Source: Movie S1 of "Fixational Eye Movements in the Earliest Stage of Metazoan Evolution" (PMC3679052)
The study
The authors film freely swimming adult medusae of the box jellyfish Tripedalia cystophora and record electrically from the upper lens eye, to study how swimming relates to what the eye sees. The eyes sit on four rhopalia, each hung from the bell by a stalk and weighted at its far end by a crystal.

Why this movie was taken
It illustrates how the angle of a rhopalium was measured in the video analysis. An untreated cultured adult (bell about 10 mm across) swims in a narrow transparent aquarium, filmed with a macro lens under ordinary lamps; there is no fluorescent marker. Single view. Drawn lines, present in the last frame but not the first: yellow dashed, the rhopalial angle being tracked; red dashed, its angle in the relaxed (t0) position. In the analysis, video fields were 20 ms apart. The caption says the video was slowed to 2 frames per second; whether this applies to the whole file is unsure. No clock or scale bar is visible in the two frames checked.

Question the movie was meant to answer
Does the angle of the rhopalium change during a bell contraction, and if so, how much and when?

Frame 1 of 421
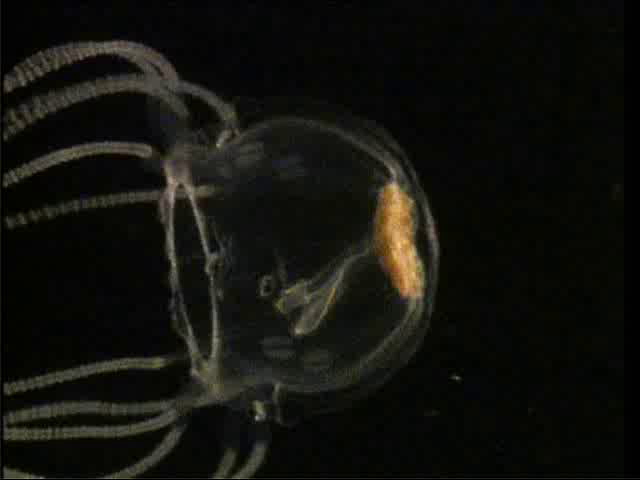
The animal is an adult *Tripedalia* medusa, a jet swimmer seen from the side, lying roughly horizontal with its tentacles trailing behind the bell opening. Striated circular muscle lining the bell squeezes water out, the velarium, a shelf of tissue around the opening, narrows the jet, and the elastic mesoglea then springs the bell open to refill. In box jellyfish, pacemaker neurons in the four rhopalia set this rhythm and signal through the nerve ring, so the structures that carry the eyes also help trigger the stroke. Each rhopalium has six eyes, two of them with lenses, and its heavy crystal acts as a plumb weight on the flexible stalk, keeping the upper lens eye pointed upward whichever way the body tilts. Each contraction could nevertheless swing the rhopalium through bell deformation, water flow and inertia, shifting the eye's view; the tracked angle tests this.

The bell now appears relaxed or nearly refilled: its wall is broadly rounded, and the transparent manubrium hangs into a roomy cavity from the stomach, whose opaque contents are probably food. One frame cannot fix the stroke phase. The small compact bodies near the bell wall are probably rhopalia, but their eyes are not resolved and no angle is marked yet.

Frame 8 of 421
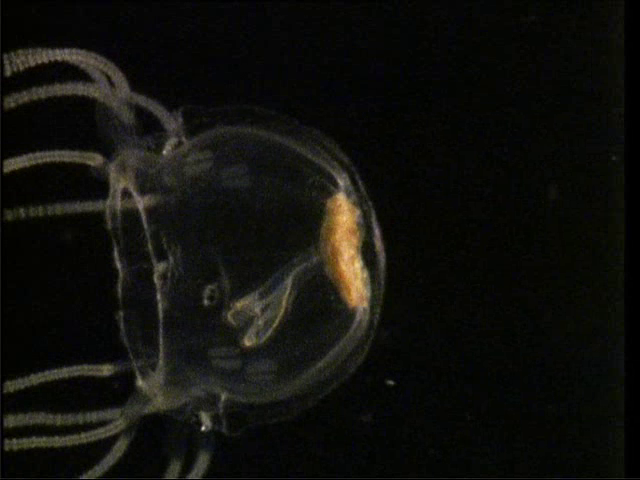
The medusa is still between strokes, with its swim muscle apparently relaxed and the elastic mesoglea holding the bell open. The bell keeps nearly the same length and width, so the circular muscle has not begun a visible squeeze. The velarial opening looks slightly wider and rounder, which could be the last easing of the velarium after an earlier stroke, but a small turn of the animal would look the same. The medusa glides forward by about 5% of its bell length past a drifting particle, probably on momentum from an earlier stroke; the rest of its displacement is camera motion.

The probable rhopalia on the upper and lower walls, and the small ringed body beside the manubrium that may be a third, keep their places relative to the bell, with no clear swing. Repeated images leave only about two new instants, perhaps 40 ms in all if consecutive fields were kept, so this stretch best serves as a relaxed baseline for the next contraction.

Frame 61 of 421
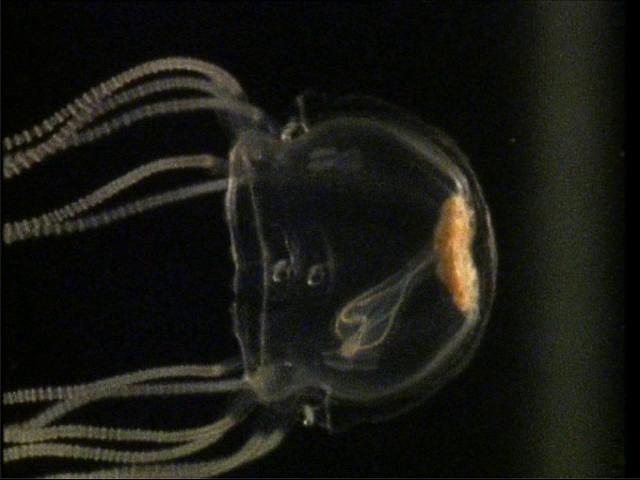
The medusa completes one jet stroke. Its circular swim muscle probably contracts, narrowing the bell by a quarter to a third, and its velarium bulges outward as water escapes, as in small individuals of other cubomedusae (PMC3577916), then crumples near peak contraction. The walls spread again, probably by mesogleal recoil, and the velarium smooths into a wide, slack ring. If images repeat as before and fields are consecutive, the stroke took about 0.3 s. The bell advances roughly four-fifths of its length past drifting particles, and its axis pitches about 4° apex-down, mostly during the squeeze.

The manubrium shows the internal flow: it lines up with the bell axis during ejection, probably swept toward the opening, then sags downward as the cavity refills.

The two ringed bodies are now clear of the velarial edge and, with the upper and lower bodies, fit all four rhopalia. The lower rhopalium's small bright outline turns with its upper end toward the apex: about 8° during the squeeze, roughly 12° during refilling, and still about 8° when the bell has reopened. This exceeds the body's pitch, but at this size each reading is good to only about 2–3°, and stalk bending cannot be separated from local wall bending.

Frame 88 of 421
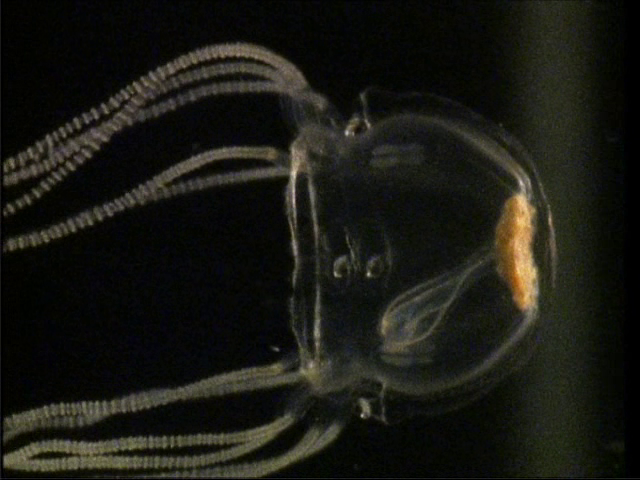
The medusa coasts between strokes without another squeeze. Its upper and lower rhopalia draw together by about 3% and then stay level within about 1%, probably because the bell springs slightly too wide on refilling and settles back. Meanwhile the velarium's open, double-contoured ring collapses into a single scalloped edge bowed behind the bell, and later reopens; water displaced by the settling walls could push it out. The animal glides about a quarter of a bell length past the background band, about 5% per image at first and 3–4% later, slowing as drag on bell and tentacles removes its momentum. If consecutive fields were kept, this took roughly 0.13 s.

The manubrium stays low, but its curled lips unfold and it lengthens slightly toward the opening, probably because the disturbed inflow is calming.

The rhopalia keep their places on the bell. The lower rhopalium's outline turns back, from about 8° of lean to within a few degrees of its direction before the stroke, while the bell barely changes shape. Stalk elasticity and the heavy crystal's weight could bring it upright, which makes this glide a recovery phase rather than a simple resting baseline.

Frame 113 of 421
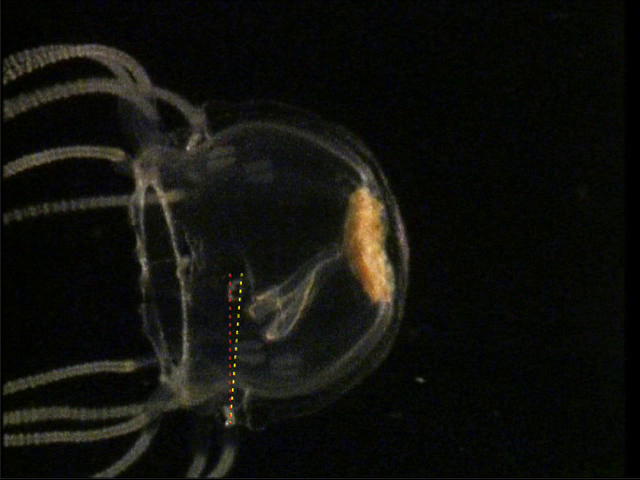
The movie now returns to the start of the same stroke and replays it more slowly with the angle marked, so the open velarium and folded manubrium are those of the relaxed bell seen at the beginning. The overlay identifies the lower body as the tracked rhopalium. In the first image a single vertical line marks its relaxed (t0) direction, 0°, although the bell axis tilts roughly 10° apex-up, consistent with the crystal keeping the eyes upright.

The interval holds only two distinct images, probably 20 ms apart if they are consecutive fields. Between them the drawn axis leans by about 4°, its upper end toward the bell apex, while the bell glides forward by only 2–3% of its length relative to a drifting particle and its width hardly changes. The rhopalium's own bright outline hardly turns. The first muscle pull on the wall, or the weighted crystal lagging as the stalk's attachment moves, could start such a swing before obvious ejection. A lean this small, however, is more probably tracing error, so the next fields must show whether it grows with contraction.

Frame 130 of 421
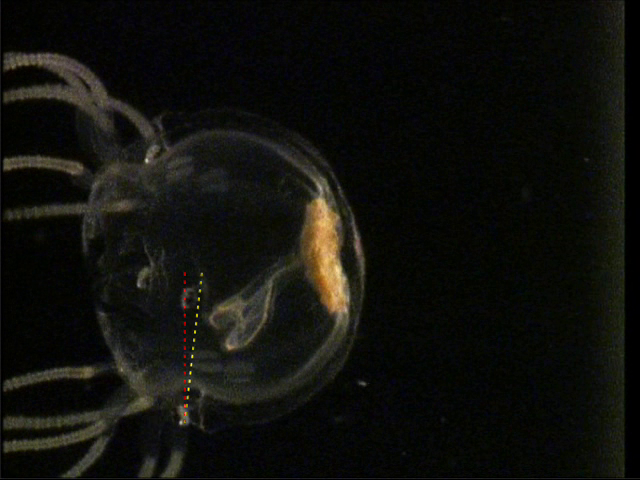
The swim muscle has now started a power stroke, and the tracked rhopalium tilts with it. The velarium, an open double-contoured ring until the last step, now bows outward as a creased membrane, probably inflated by rising pressure in the bell. The distance between upper and lower rhopalia shrinks by only about 5%, the bell gains about 5% of its length on the drifting particle, and the manubrium stays folded and sagging, so ejection is just beginning.

The rhopalial angle first falls from about 4° to 2–3°, then reaches about 6° as the velarium bulges, its upper end toward the apex. The 4° lean noted earlier was therefore not the start of a steady swing; wobble or tracing error of about 2° could explain it. The present tilt stands only modestly above that scatter. Bending of the contracting wall could cause it, as could the heavy crystal lagging the accelerating bell. These are two new images, perhaps 40 ms if fields are consecutive.

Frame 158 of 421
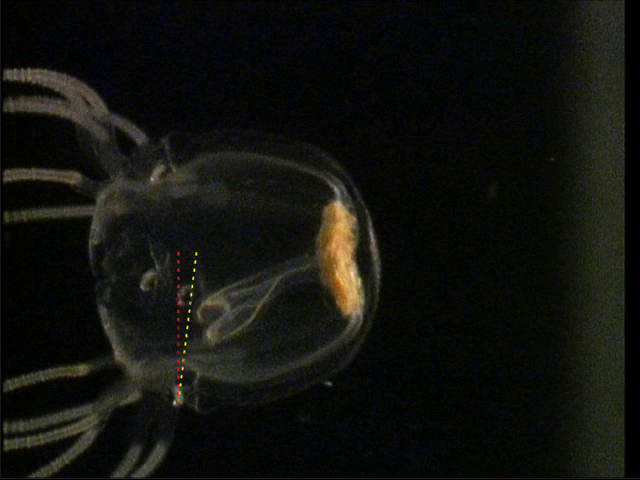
The medusa is now in the main ejection phase of its power stroke, and the rhopalial lean has persisted. The circular swim muscle is probably shortening strongly, because the upper and lower rhopalia draw about 14% closer together, larger in the first step than in the second. The bell travels roughly a sixth of its length past drifting particles, faster than before, and begins to pitch apex-down, by 1–2°. Its manubrium unfolds, lengthens and swings toward the bell axis, probably drawn out by escaping water.

The rhopalial angle rises from about 6.5° to 8°, then falls to nearly 7° while the bell keeps narrowing; that small fall lies within the earlier scatter. The rhopalium's own outline turns the same way, by several degrees, so a real tilt is now likely. Body pitch acts in the same direction but is too small to supply all of it. A crystal lagging during acceleration or bending of the wall could add the rest. There are two new images, perhaps 40 ms.

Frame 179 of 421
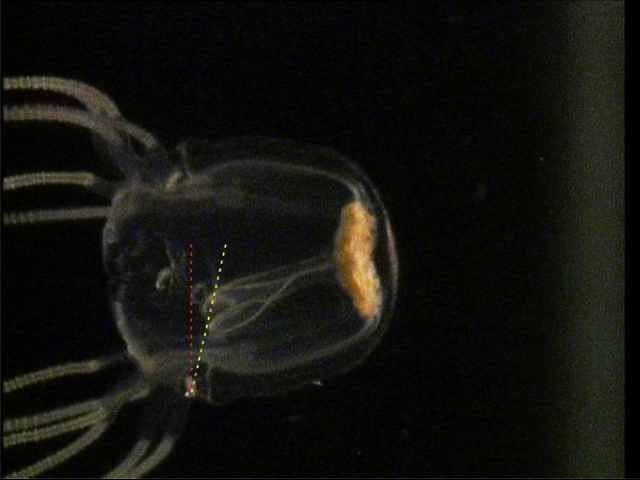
The tracked rhopalium stays tilted while the medusa is still ejecting water, and its drawn lean nearly doubles, from about 6.5° to 13°, upper end farther toward the bell apex. Part of this jump may be tracing: the rhopalium's own bright outline, already turned by about 8°, hardly changes in this step. The line through the upper and lower rhopalia turns by only about 1° here, so pitching cannot explain the jump. Since the stroke began, however, the body has pitched 3–4° apex-down, in the same sense as the lean, and may have carried the rhopalium with it in part.

The swim muscle continues to squeeze: these rhopalia draw another 7% or so closer, and the bell advances about a tenth of its length past drifting particles. The manubrium lengthens slightly and lifts toward the axis, as expected if outflow still pulls on it. Inward bending of the lower wall would tip the rhopalium this way, as would its heavy crystal lagging as the bell surges. Only one new image appears, so this step probably took about 20 ms.

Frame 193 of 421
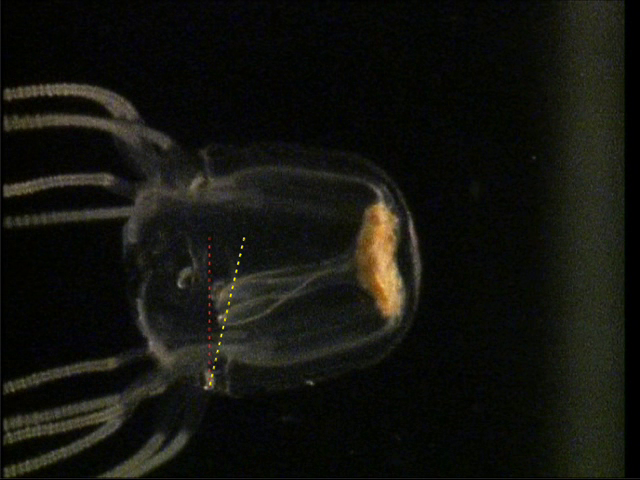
The medusa is still in its power stroke, but the tracked rhopalium has stopped swinging: its drawn lean holds at about 13°, upper end toward the apex. Its own bright outline also holds, though at a smaller tilt of 7–8° from rest, so the pause is better supported than the exact size.

The circular swim muscle keeps shortening: the upper and lower rhopalia draw another 5–6% together, slightly less than in the last step. Ejection apparently continues, because the manubrium lengthens by about a tenth and its spread lips gather, probably drawn out by the flow. The bell again advances about a tenth of its length past drifting particles, so thrust may now be roughly balancing drag.

Tilt and narrowing are therefore not locked step for step. With little further acceleration, crystal lag alone should start to ease, although viscous damping could delay this; sustained wall bending could also hold the angle. This is one new image, probably 20 ms, so it cannot yet be called the peak.

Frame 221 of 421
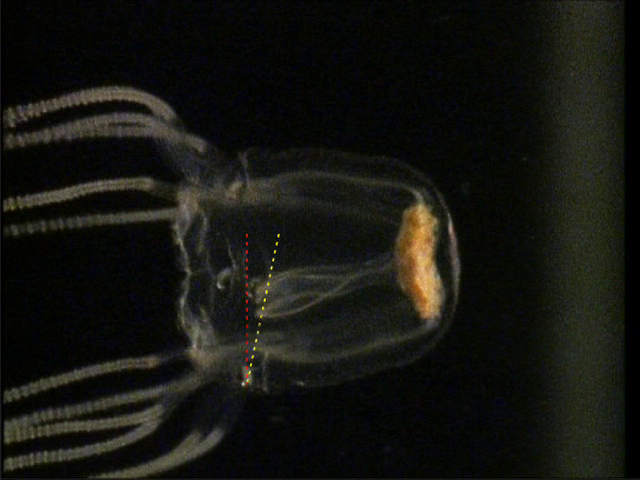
The medusa reaches the end of its power stroke, and the tracked rhopalium remains tilted. Its drawn angle rises from about 13° to 15°, then reads 12°; the fall only modestly exceeds the scatter, and the rhopalium's own outline stays near 7–8°, so an easing is not certain. The body has by now pitched 4–5° apex-down since the stroke began, in the same sense as the lean, but hardly pitches between these two images.

The circular swim muscle is probably at full shortening: the upper and lower rhopalia draw together by about 4%, then no further, leaving them about 30% closer than at rest. The bulging velarium flattens and crumples, as if pressure is dropping, and forward travel per image falls from roughly a tenth of a bell length to somewhat less.

If the small fall in angle is real, reduced water drag on the rhopalium or a damped crystal catching up would fit it; local wall bending is not excluded. Across this interval the bell is near its narrowest, yet the lean is no greater than a few degrees above its earlier plateau. These are two new images, perhaps 40 ms.

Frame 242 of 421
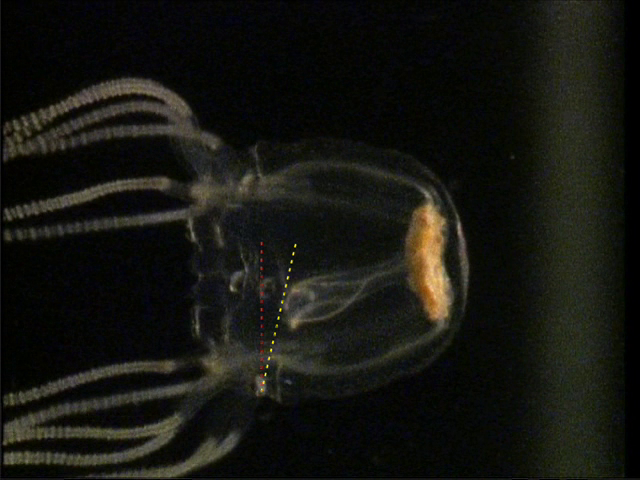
The medusa has passed from squeezing to refilling, yet the tracked rhopalium stays tilted. The circular muscle is probably relaxing and letting the mesoglea recoil, because the upper and lower rhopalia move apart by about 4% in each of two steps. The manubrium shortens by roughly a sixth and its lips curl back, as expected when outflow stops and water enters. The velarium stays pleated, so it has not yet regained the open, slack ring. Forward travel drops to about 5% of a bell length per image, now mostly a glide.

The rhopalial angle reads about 12°, then 13° twice, so the easing noted earlier has not continued. The lean thus outlasts peak narrowing. Simple crystal lag fits less well, since a slowing bell should let the crystal swing forward and reduce the lean, unless damping is strong. Wall near the rhopalium that is still bent, or slow stalk recoil, could hold it. These are two new images, perhaps 40 ms.

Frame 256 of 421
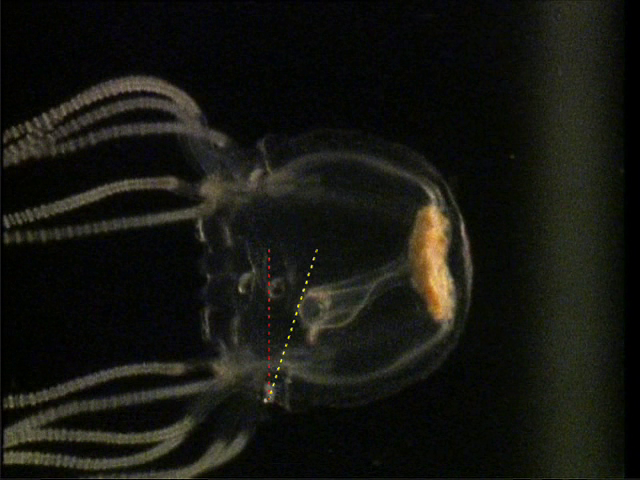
The medusa is refilling, and its tracked rhopalium swings farther instead of returning to rest. Its lean rises from about 13° to 18°, upper end toward the apex, the largest tilt so far. The rhopalium's own outline turns the same way by about 4°, so the step is probably real, although the outline's total tilt is smaller, near 10°. The line between upper and lower rhopalia hardly turns in this step, so body pitch does not explain it.

Mesogleal recoil is probably reopening the bell: these rhopalia separate by another 6%, while the bell becomes slightly shorter. The manubrium shortens by roughly a tenth and its lips spread, probably pushed back by incoming water. The apex advances only 1–2% of a bell length but the margin 3–4%, because the bell shortens as it widens while the body glides on.

The angle now grows while the bell widens, arguing against both narrowing alone and simple crystal lag behind an accelerating body. Local distortion of the springing wall, or water dragging the rhopalium as its attachment moves outward, fits better. Only one new image appears, probably 20 ms.

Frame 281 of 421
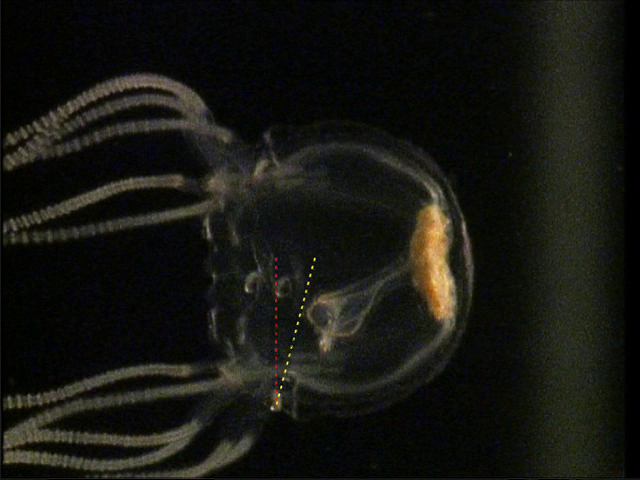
The medusa is still refilling, and its tracked rhopalium stays strongly tilted, upper end toward the apex. Its drawn lean falls from about 18° to 15°, only a little beyond the 2° scatter, while the rhopalium's own outline does not turn back and reads about 12° from rest. A return toward rest is therefore not established in this step; the rhopalium is more probably near its greatest tilt. The line joining the upper and lower rhopalia turns by less than 1°, so body pitch contributes little to the change.

Mesogleal recoil probably drives the reopening: these rhopalia separate by another 7%, and the bell shortens by about 3% as its margin draws toward the nearly stationary apex. The manubrium shortens slightly and sags, its lips spreading, as expected with inflow.

The attachment moves outward at least as fast as before, so continued water drag from this movement could hold the tilt, as could local bending of the wall. Stalk elasticity and the crystal's weight have not yet visibly won. The upper lens eye would still be well off its resting direction after this one new image, probably 20 ms.

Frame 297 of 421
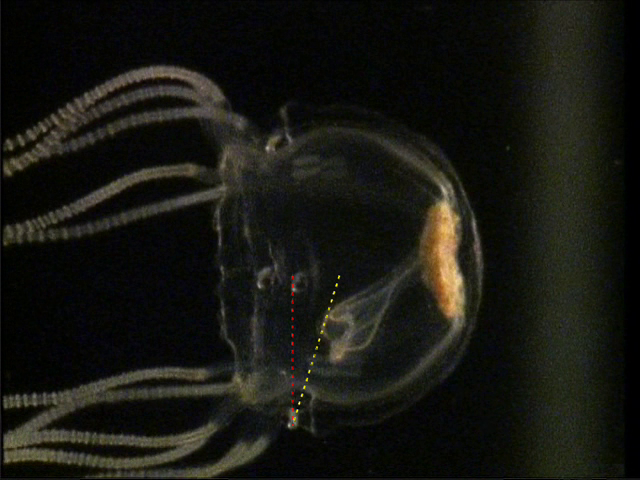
The medusa keeps refilling, and its tracked rhopalium remains close to its greatest tilt. The drawn lean holds at about 14.5°, then reads about 17°, upper end toward the apex. The 2–3° rise barely exceeds the scatter, and the rhopalium's own outline stays at 11–12° from rest, so these images show a sustained tilt rather than a new swing.

Mesogleal recoil probably still drives the opening: the upper and lower rhopalia separate by roughly 10% and then 6%, while bell length hardly changes. The velarium loses its deep pleats and regains two contours, as its slack ring reopens; the manubrium sags slightly lower. The line joining the rhopalia turns by only about 1°, so body pitch contributes little.

The tilt is held while widening slows, so outward water drag alone fits poorly. The apex advances about 2–3% of a bell length per image, up from about 1%, although nothing is squeezing: the bell is no longer shortening, and incoming water may also add a little push. Local wall distortion, or a lagging crystal, could keep the rhopalium tipped. These are two new images, perhaps 40 ms.

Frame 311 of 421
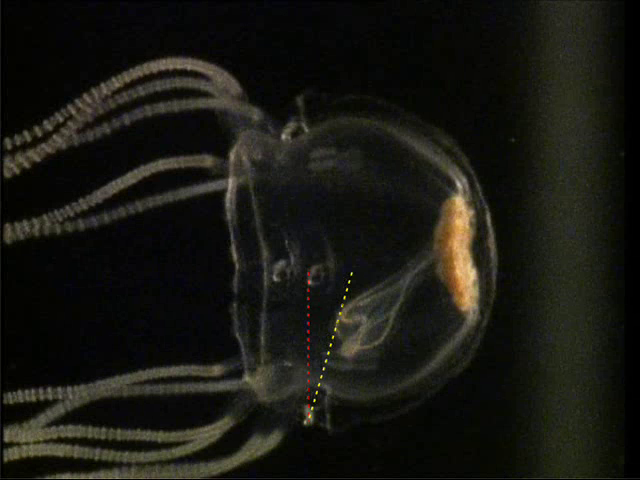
The medusa is finishing its refill, yet its tracked rhopalium remains tilted. Mesogleal recoil is probably nearly spent: the upper and lower rhopalia separate by only 3–4%, well below the last step, and end about 3% farther apart than before the stroke, a slight overshoot. Bell length stays almost constant. The velarium's scalloped edge smooths into an open, double-contoured ring, as expected once jet pressure has gone. The apex glides forward 3–4% of a bell length past the background, a little faster than early in refilling, while the manubrium still sags.

The drawn angle reads about 16° against 17°, a change within the scatter; the rhopalium's own outline eases to about 8° from rest. Either way, a bell as wide as before the stroke now goes with a clear lean, when earlier it went with almost none. This weakens overall wall narrowing as the cause and favours a delayed return, perhaps from viscous damping or slow stalk recoil, although bending close to the rhopalium remains possible. This is one new image, probably 20 ms, and the upper lens eye is probably still off its resting direction.

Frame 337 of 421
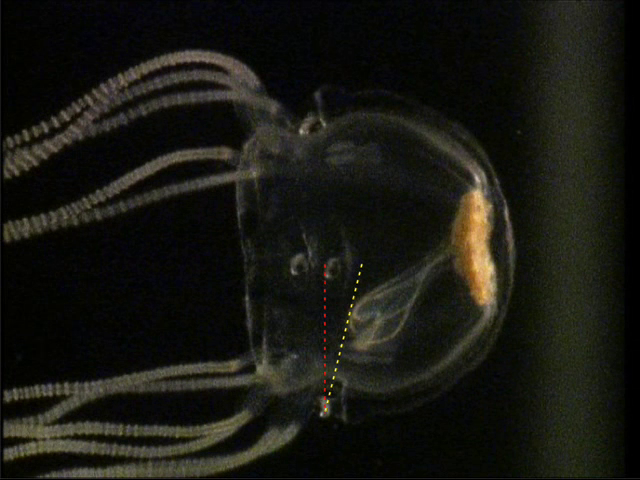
The medusa has stopped refilling, and the bell appears to settle back from a slight overshoot while the tracked rhopalium is still tilted. The upper and lower rhopalia draw about 1% closer but remain slightly farther apart than before the stroke. The velarium's open, double-contoured ring closes into a fainter, slightly creased edge that lies a little farther behind the bell, probably pushed out by water that the settling walls displace. The apex gains roughly 5% of a bell length on a drifting particle, up from about 3%, whereas the margin keeps a nearly steady pace, so much of this rise is the bell lengthening again. A weak muscle contraction could look similar, but no clear squeeze is present.

The rhopalial angle falls from about 16° to 14°, upper end still toward the apex, a change no larger than the scatter, and the line joining the rhopalia hardly turns. The rhopalium's own outline holds near 7–8° from rest. It is thus still displaced at a bell width that earlier went with almost no lean, which supports a slow return. This is one new image, probably 20 ms.

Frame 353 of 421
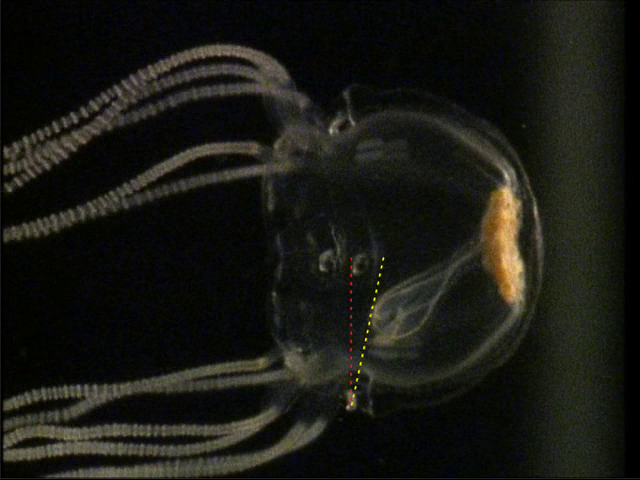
The medusa is gliding with its bell settling to resting width, and the tracked rhopalium slowly loses its lean. The upper and lower rhopalia draw together by about 1% and then less, reaching the same separation as before the stroke rather than narrowing past it. The velarium still bows out as a scalloped, creased membrane, so a little water probably leaves, but elastic settling after the overshoot explains this at least as well as a weak contraction. In tethered animals of this species the average contraction time is about 200 ms and pulses come roughly once a second (PMC3206948), so a new stroke this soon would be unusual. The apex gains 4–5% of a bell length on a drifting particle in each step.

The rhopalial angle falls from about 14° to 12° and holds there. Each step lies within the scatter, but the rhopalium's own outline also declines, to about 6° from rest, so a real, slow return is likely. The line joining the rhopalia turns by less than 1°. Stalk elasticity and the crystal's weight probably restore it. These are two new images, perhaps 40 ms.

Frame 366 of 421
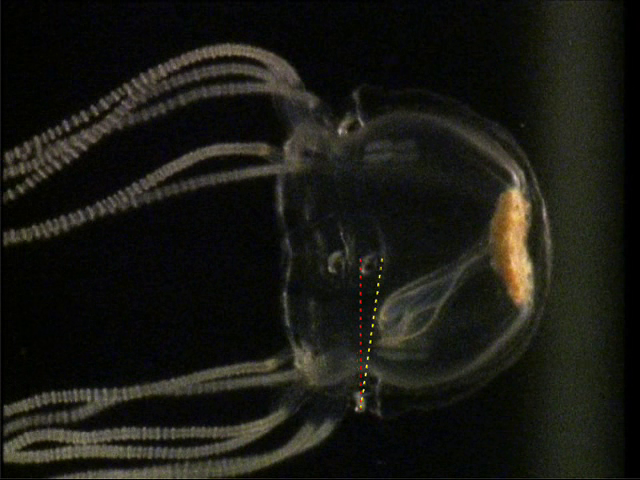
The medusa's tracked rhopalium is swinging back toward rest while its bell keeps a constant width. Its lean drops from about 12° to 8°, upper end still toward the apex; the 4° step exceeds the earlier scatter and extends a decline from 17°. The rhopalium's own outline also turns back, to about 5° from rest, so a real return is well supported. The line joining the upper and lower rhopalia does not turn, so body pitch is not responsible. Stalk elasticity and the crystal's weight probably drive this righting, with a slowing bell perhaps helping the crystal swing forward.

The upper and lower rhopalia have stopped drawing together and sit at their pre-stroke separation. The velarium's edge moves slightly closer to the bell, as if the outflow behind it is fading, and the apex gains only 3–4% of a bell length on a drifting particle, as in a slowing glide. Righting now, with the wall still, shows that the rhopalium can move without an accompanying change in overall bell shape. This is one new image, probably 20 ms.

